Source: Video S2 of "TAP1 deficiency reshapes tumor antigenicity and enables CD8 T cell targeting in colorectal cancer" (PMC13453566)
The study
TAP1 is part of the machinery that loads peptides onto HLA class I. The authors score TAP1 in patient tumors, expand CD8 T cells from tumors, and test how these respond to SW480 colorectal cancer cells with or without TAP1 (CRISPR knockout), in 2D culture and in 3D spheroids.

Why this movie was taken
It is one of a pair, wild-type (Video S1) and TAP1 knockout (this one). A TAP1-knockout SW480 spheroid, grown with collagen I, received IFN-γ (500 U/mL) on day 3. On day 5, cells of 91AE, a CD8 T cell clone from a patient's tumor, were added at 5 T cells per tumor cell. Red: T cells labelled with Cytolight. Green: NucView 488, a caspase-3/7 substrate reporting apoptosis. Grey: apparently transmitted light. Single panel, Cell Discoverer 7 microscope, one image per hour for 48 h (day 5 to 7); no clock printed. Scale bar 200 µm. Identified from file order.

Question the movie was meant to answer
Where do the T cells go relative to the spheroid, and do spheroid shape and caspase signal change over time?

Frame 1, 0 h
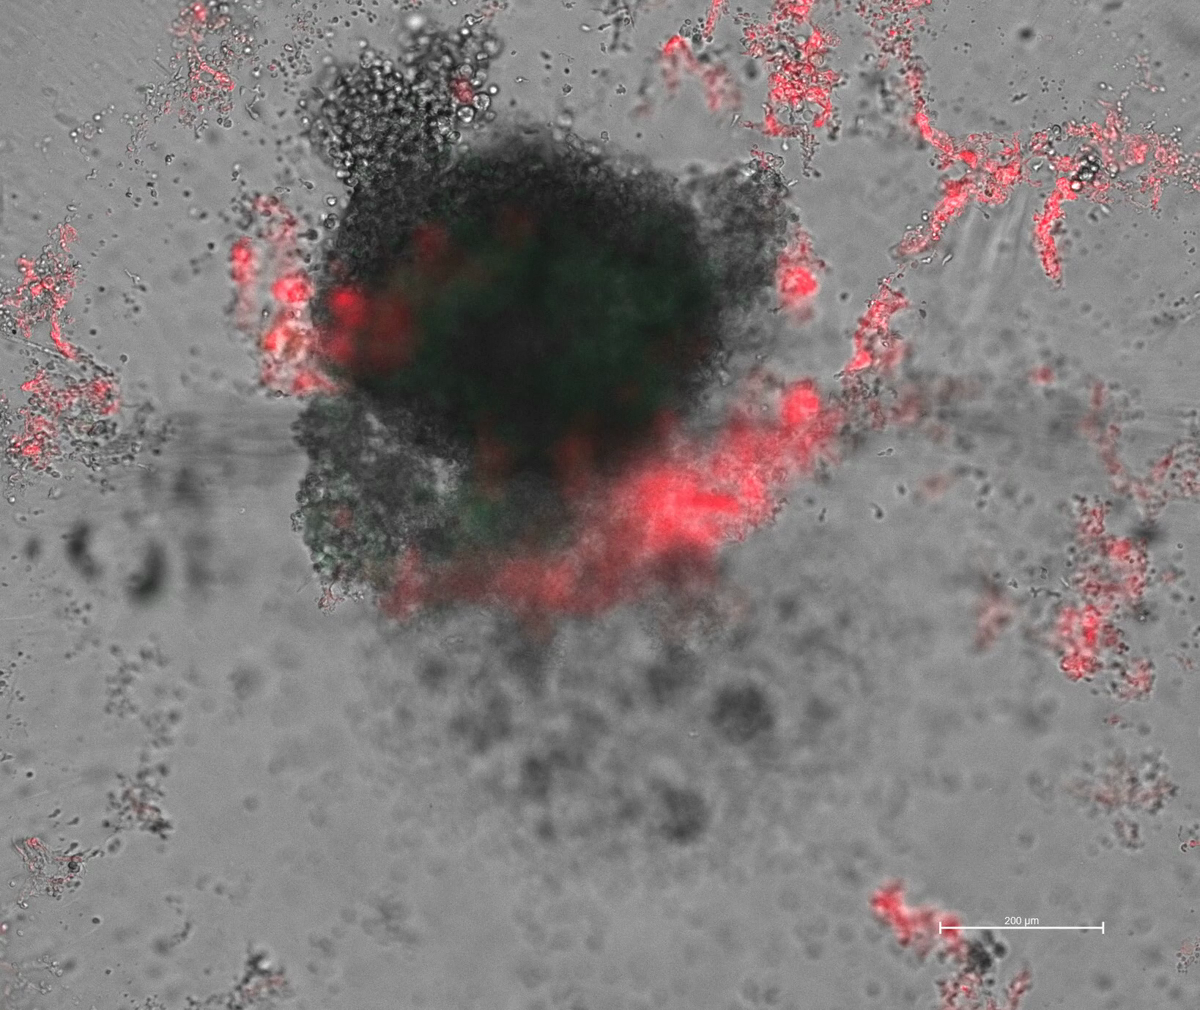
A spheroid of SW480 colorectal cancer cells faces CD8 T cells of the tumor-derived clone 91AE. Normally TAP1 pairs with TAP2 to pump cytosolic peptides into the ER, where they stabilize HLA class I for display. A CD8 T cell whose receptor fits such a complex stops, forms a synapse and delivers perforin and granzymes, which activate caspase-3/7. Without TAP1 the peptide repertoire should shift to TAP-independent peptides. The target need not be invisible: the authors report that IFN-γ raised HLA class I on cells of these spheroids, TAP1 knockout included, and other human CD8 T cells recognize TAP-deficient cancer cells through such peptides [PMC8783882]. The movie tests whether T cells gather on and kill this target; Fas ligand or secreted cytokines could also act without fresh peptide recognition.

At the start the tumor cells form a dense, opaque mass roughly 450–500 µm across, with looser lobes and rounded, weakly attached cells at its margin. T cells already lie in clumps against parts of its flank and in strands far from it; this probably reflects where they settled, not yet directed homing. Blurred Cytolight over the mass could be T cells above or below it, so it does not prove infiltration. Caspase signal is faint and diffuse in the core and one lobe, probably baseline death from poor oxygen and nutrient supply, although thick tissue may hide more.

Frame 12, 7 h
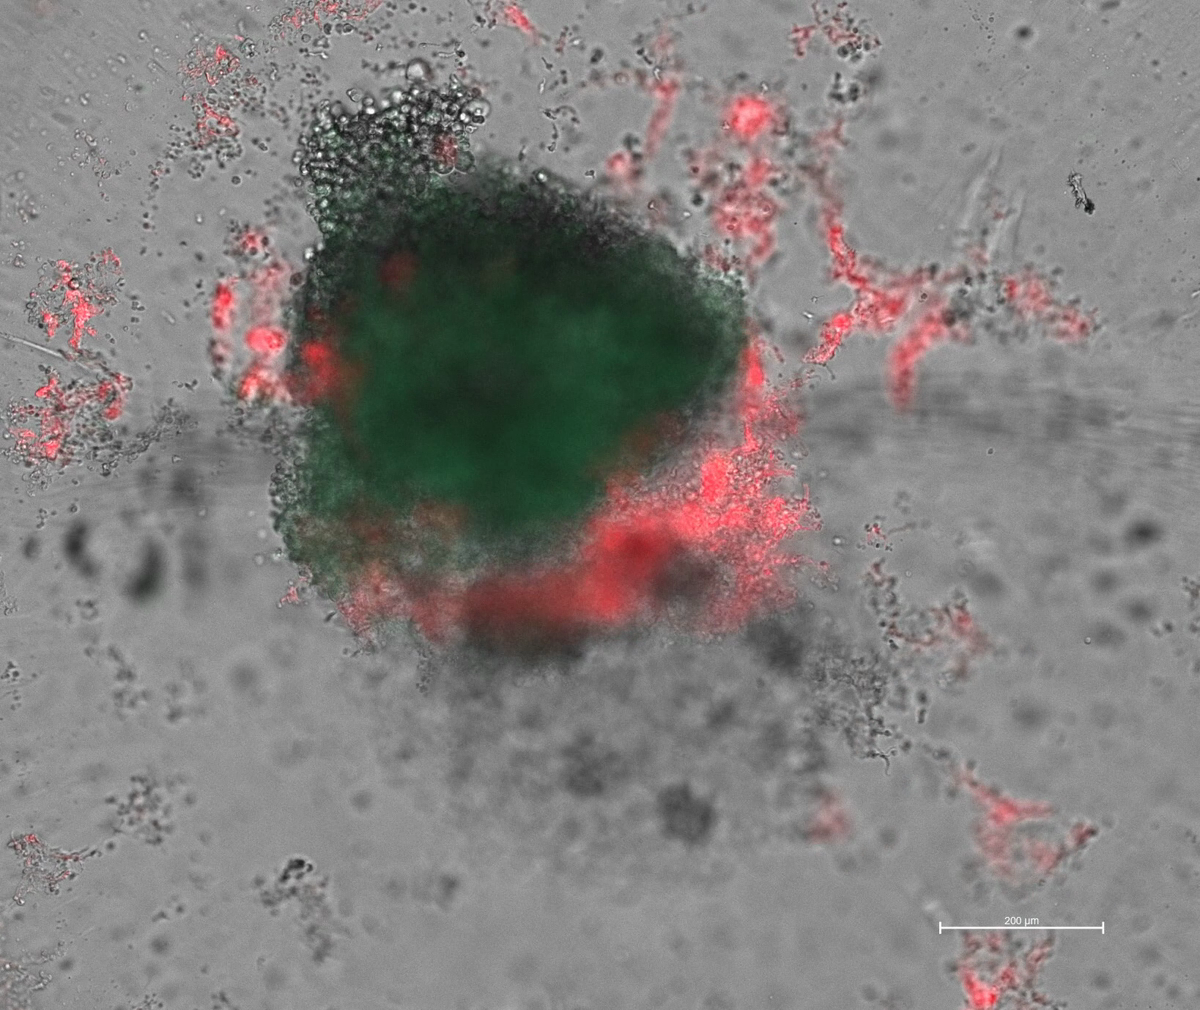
Apoptosis is building throughout the TAP1-knockout spheroid: caspase-3/7 signal rises hour by hour, fills much of the dense mass by 7 h, and appears faintly in the looser lobes. It is not concentrated where T cells touch the tumor, so contact killing alone does not explain the pattern. Hypoxic or IFN-γ-driven stress, soluble death signals, or slow entry of NucView into dense tissue could all contribute; cleaved dye stays on DNA, so the signal also accumulates. Without a T-cell-free spheroid, this rise cannot be credited to 91AE.

The tumor mass changes from round to wedge-shaped mostly in the first hour, as a side lobe merges with it, too early to follow from the caspase rise; settling or rotation is likely. T cell strands on the side of the main T cell bank stream toward the spheroid, some by 100–150 µm between consecutive images at first and then ever more slowly, and one reaches the bank by about 4 h. The bank broadens into a granular sheet, without visible advance into the tumor. Strands beyond the opposite flank hold still, so this is not whole-field drift. Whole strands moving that fast and then slowing look more like passive transport, by flow, a sloping floor or contracting matrix, than like single T cells homing.

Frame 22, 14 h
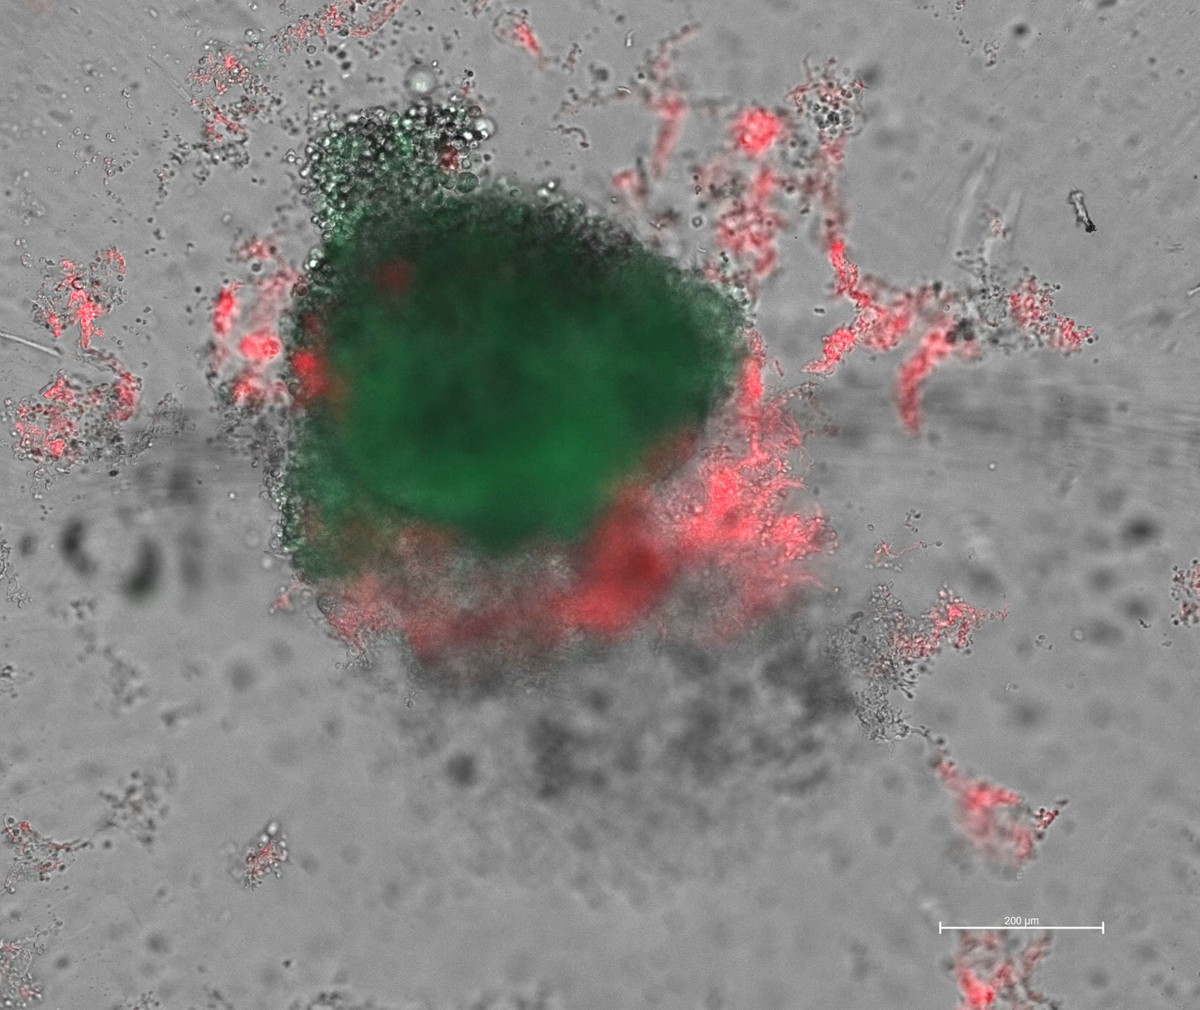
Apoptosis keeps rising, and it now clearly reaches the loosely attached tumor cells. In the side lobe farthest from the main T cell bank, separate caspase-3/7-positive cells appear gradually, most clearly from about 10 h. NucView should reach these exposed cells easily, so slow dye entry is a weak explanation here; new caspase activation is more likely. Few labelled T cells lie in that lobe, so soluble signals, IFN-γ stress or loss of attachment remain as plausible as direct killing.

The dense mass also brightens, now more in the half facing the T cell bank. That bias would fit killing from that side, but tissue thickness and focus could also produce it, and the signal is not a rim at the contacts.

The mass keeps its size while its T cell-facing edge rounds off. The T cells there thin from a thick band into a looser sheet, with a clump persisting at the edge. They probably settle or spread; no inward advance is visible, and distant groups mostly hold position.

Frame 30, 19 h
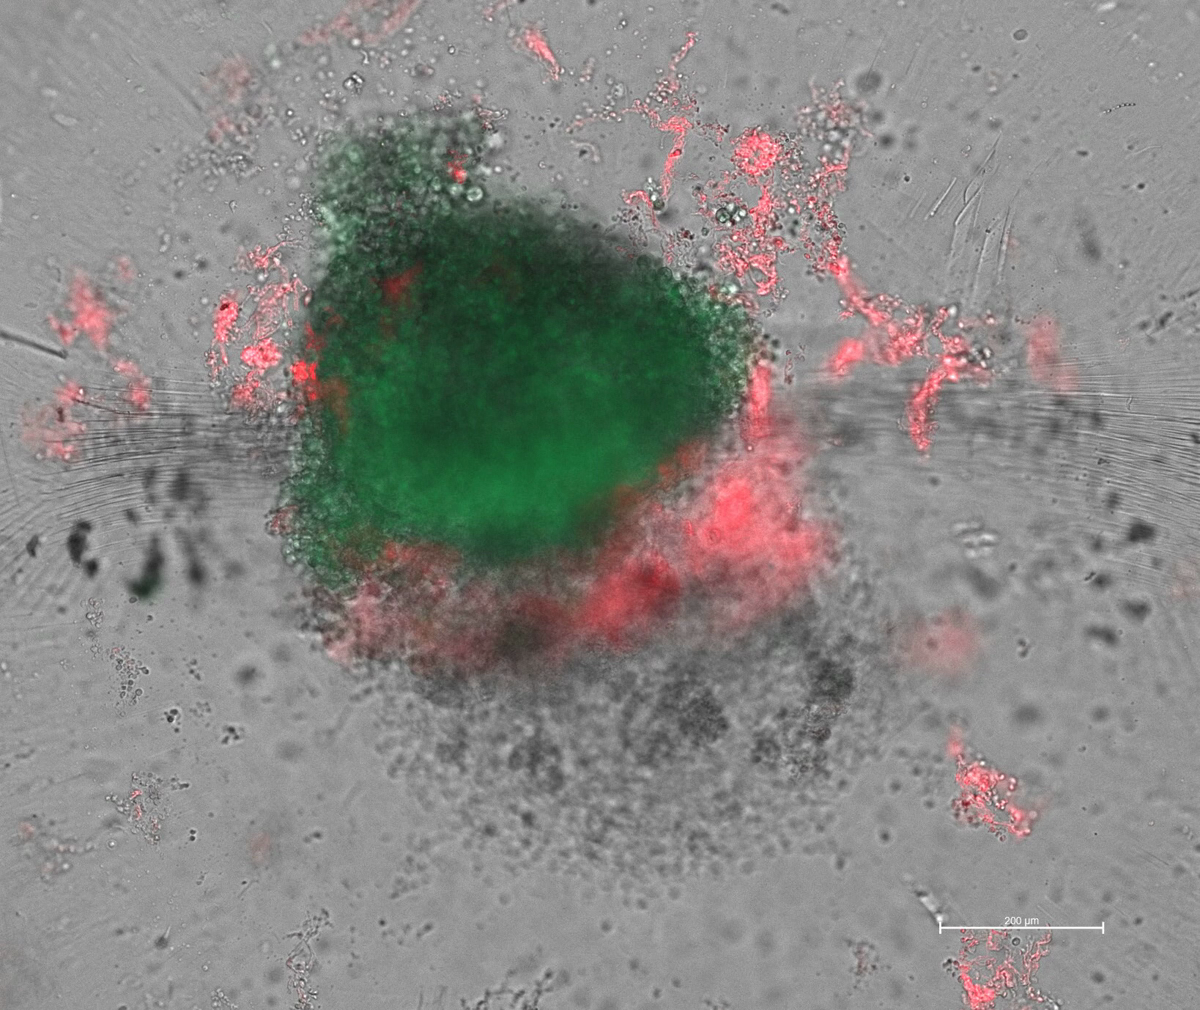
Apoptosis in the TAP1-knockout spheroid keeps accumulating: between 14 and 18 h, before any change of focus, caspase-3/7 signal rises by about a fifth in the core and by nearly a third in the half facing the T cell bank, but only slightly in the opposite half. That gradient would fit killing or soluble factors from the T cell side, although tissue thickness and the accumulating dye could shape it too. The mass keeps its size and outline. At 19 h the focal plane shifts, so the sharper caspase texture then is not a sudden wave of death. It does resolve much of the outer haze into grains, including away from the main T cell bank, supporting apoptosis of many separate cells.

The same shift shows that the shadow beyond the T cell bank is a cloud of loose cells or debris with little Cytolight or caspase signal at this focus. Within it, one dense clump moves roughly 130 µm toward the spheroid and joins the T cell bank by 18 h, while neighbouring clumps move much less, so whole-field drift cannot explain it. It may be weakly labelled T cells or shed tumor cells, moving or being pulled. Labelled T cells still show no inward advance. Fine lines flanking the mass, already blurred there earlier, may be matrix fibres or marks in the well floor.

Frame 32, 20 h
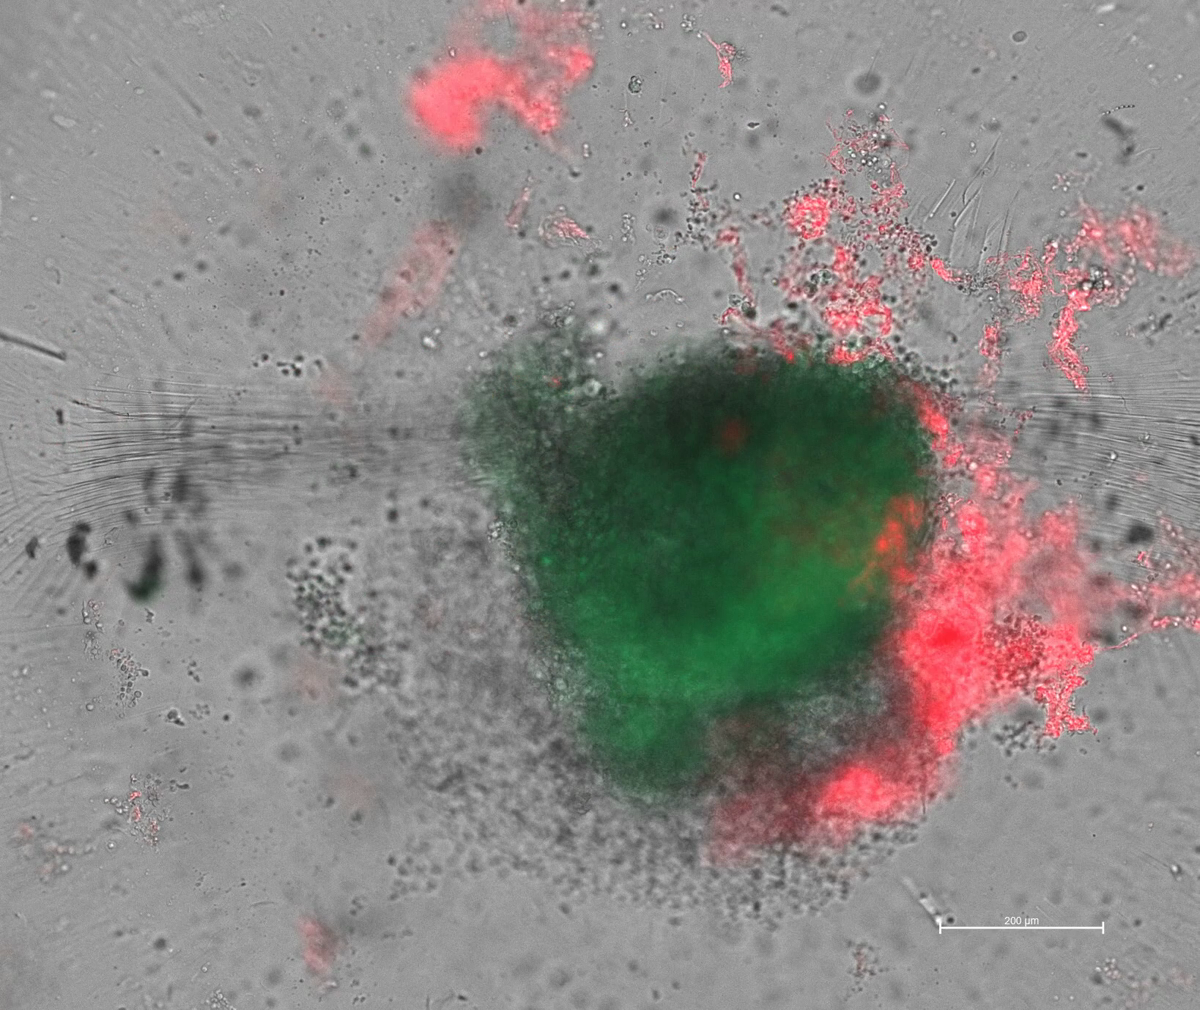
The TAP1-knockout spheroid shifts bodily by about 320–350 µm within one hour, much farther than at any time since the start. Small clumps and marks near the well floor hold position, so this is not stage drift. T cell groups move by different amounts and in different directions: those on the far flank lose contact, while others pack against the opposite side. A whole mass and its neighbours moving this way suggests fluid flow, handling or loss of anchorage, not T cell homing.

The tumor mass stays coherent, keeps its side lobe and slides over the loose cell cloud. Caspase-3/7 signal shows no clear jump, so the new contacts have not yet visibly added apoptosis. Cytolight overlapping the margin beside the T cell bank could be cells above or below, or pressed in, so it does not prove infiltration. The flanking lines stay in place as the mass leaves, so the spheroid does not hold them under tension.

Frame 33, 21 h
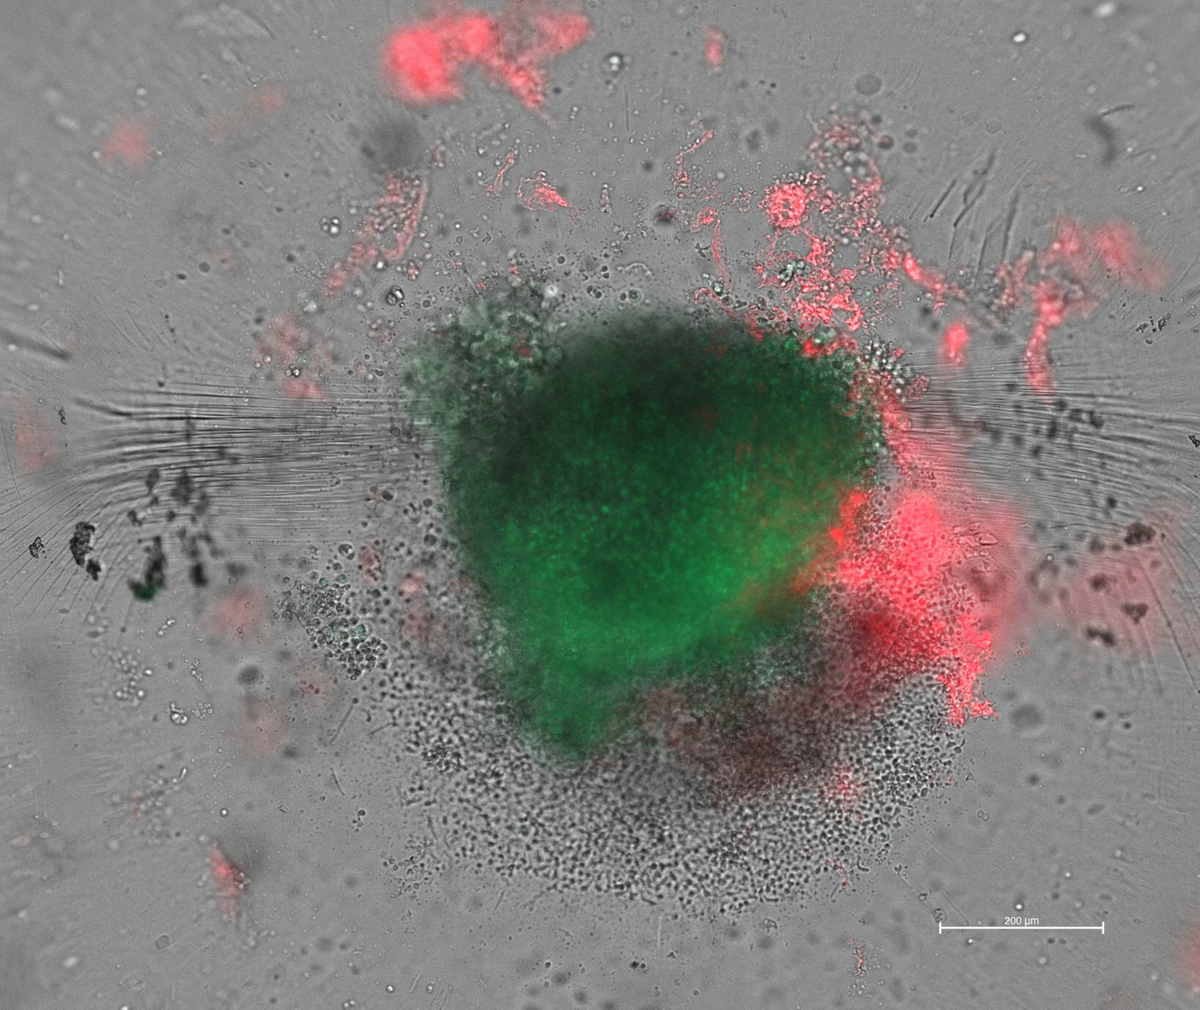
The TAP1-knockout spheroid is still poorly anchored: it moves again, by roughly 70–100 µm, as one coherent mass while marks near the well floor hold position. Scattered T cell groups move in broadly the same direction but by different distances, so flow or sagging of soft matrix is likelier than homing. A T cell strip at the tumor margin travels with the mass, which suggests it adheres to the surface or is lightly embedded. It stays at the edge, with no inward advance.

Deeper focus resolves the loose cloud as a dense layer of separate rounded cells, about 10 µm wide, rather than mainly debris. Their size would suit activated T cells with weak label, or small tumor cells; Cytolight overlies only part of the layer. Few carry caspase signal, so most are not visibly in apoptosis.

Caspase signal in the mass looks more punctate, probably from the same focus change, and shows no clear surge beside the T cells.

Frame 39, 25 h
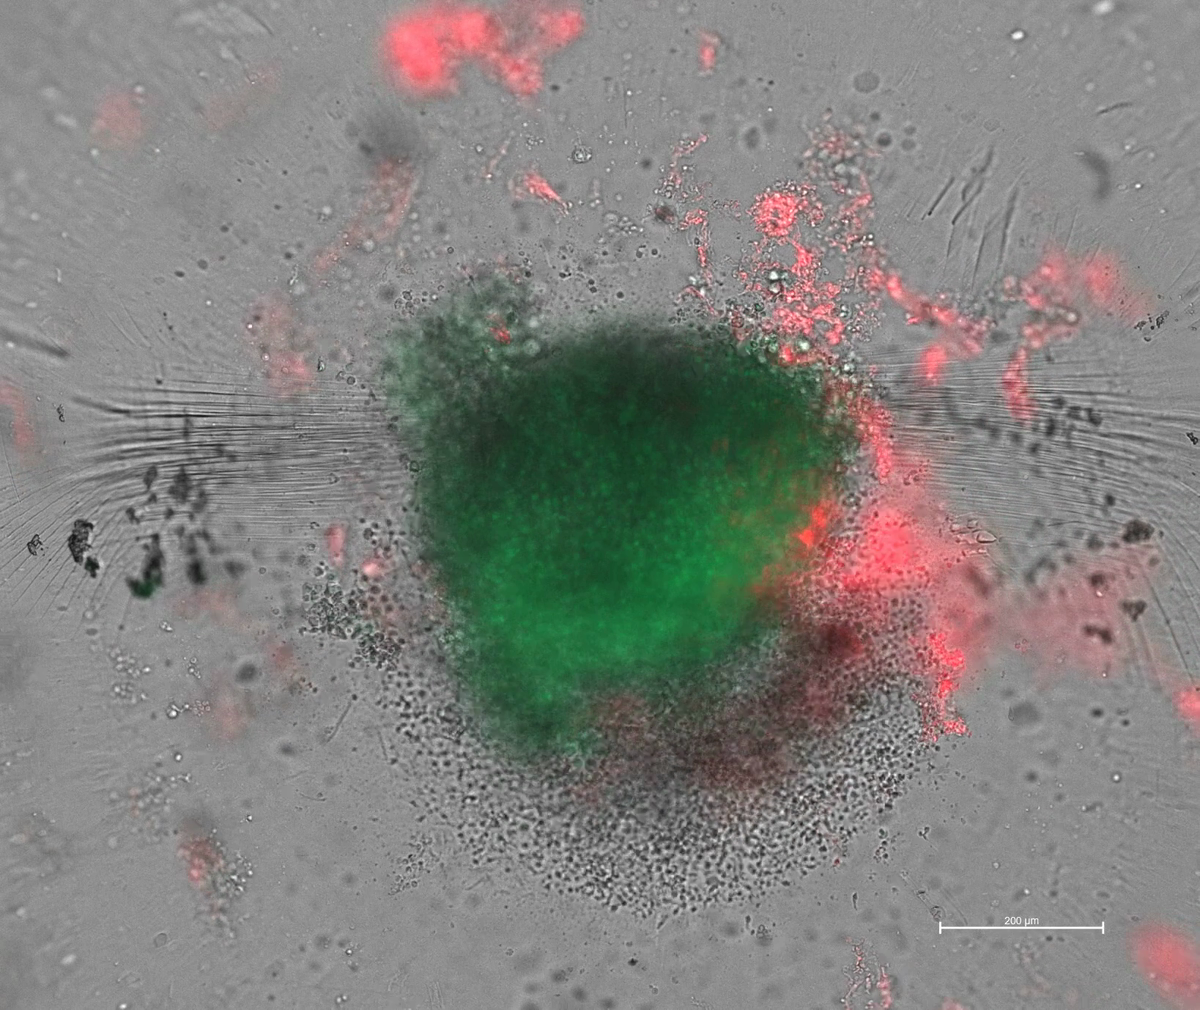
The TAP1-knockout spheroid slows: it slides roughly 20 µm further by 22 h and about 15 µm more by 25 h, while the flanking lines stay put. Many T cell groups shift the same way and slow too, so a fading flow or matrix relaxation still fits better than homing. The pointed lower end of the mass becomes blunter, probably through settling or slight rotation, since the tumor keeps its bulk without obvious fragmentation.

The T cell strip travels with the tumor margin, strengthening the case that it adheres there. Grainy Cytolight reaches several tens of micrometres inside the visible edge, but traces were present at 21 h and no front advances, so shallow entry and overlying cells remain possible. The neighbouring T cell bank looks thinner, and unlabelled or weakly labelled cells separate it from the strip.

Apoptosis continues to accumulate: caspase-3/7 signal summed over the spheroid grows by about a tenth over these hours. The gain is spread through the mass, with no clear new focus beside this strip. That argues weakly against death concentrated at these contacts, but not against T cell effects acting at a distance; Cytolight overlap and dense tissue could also hide a local rise.

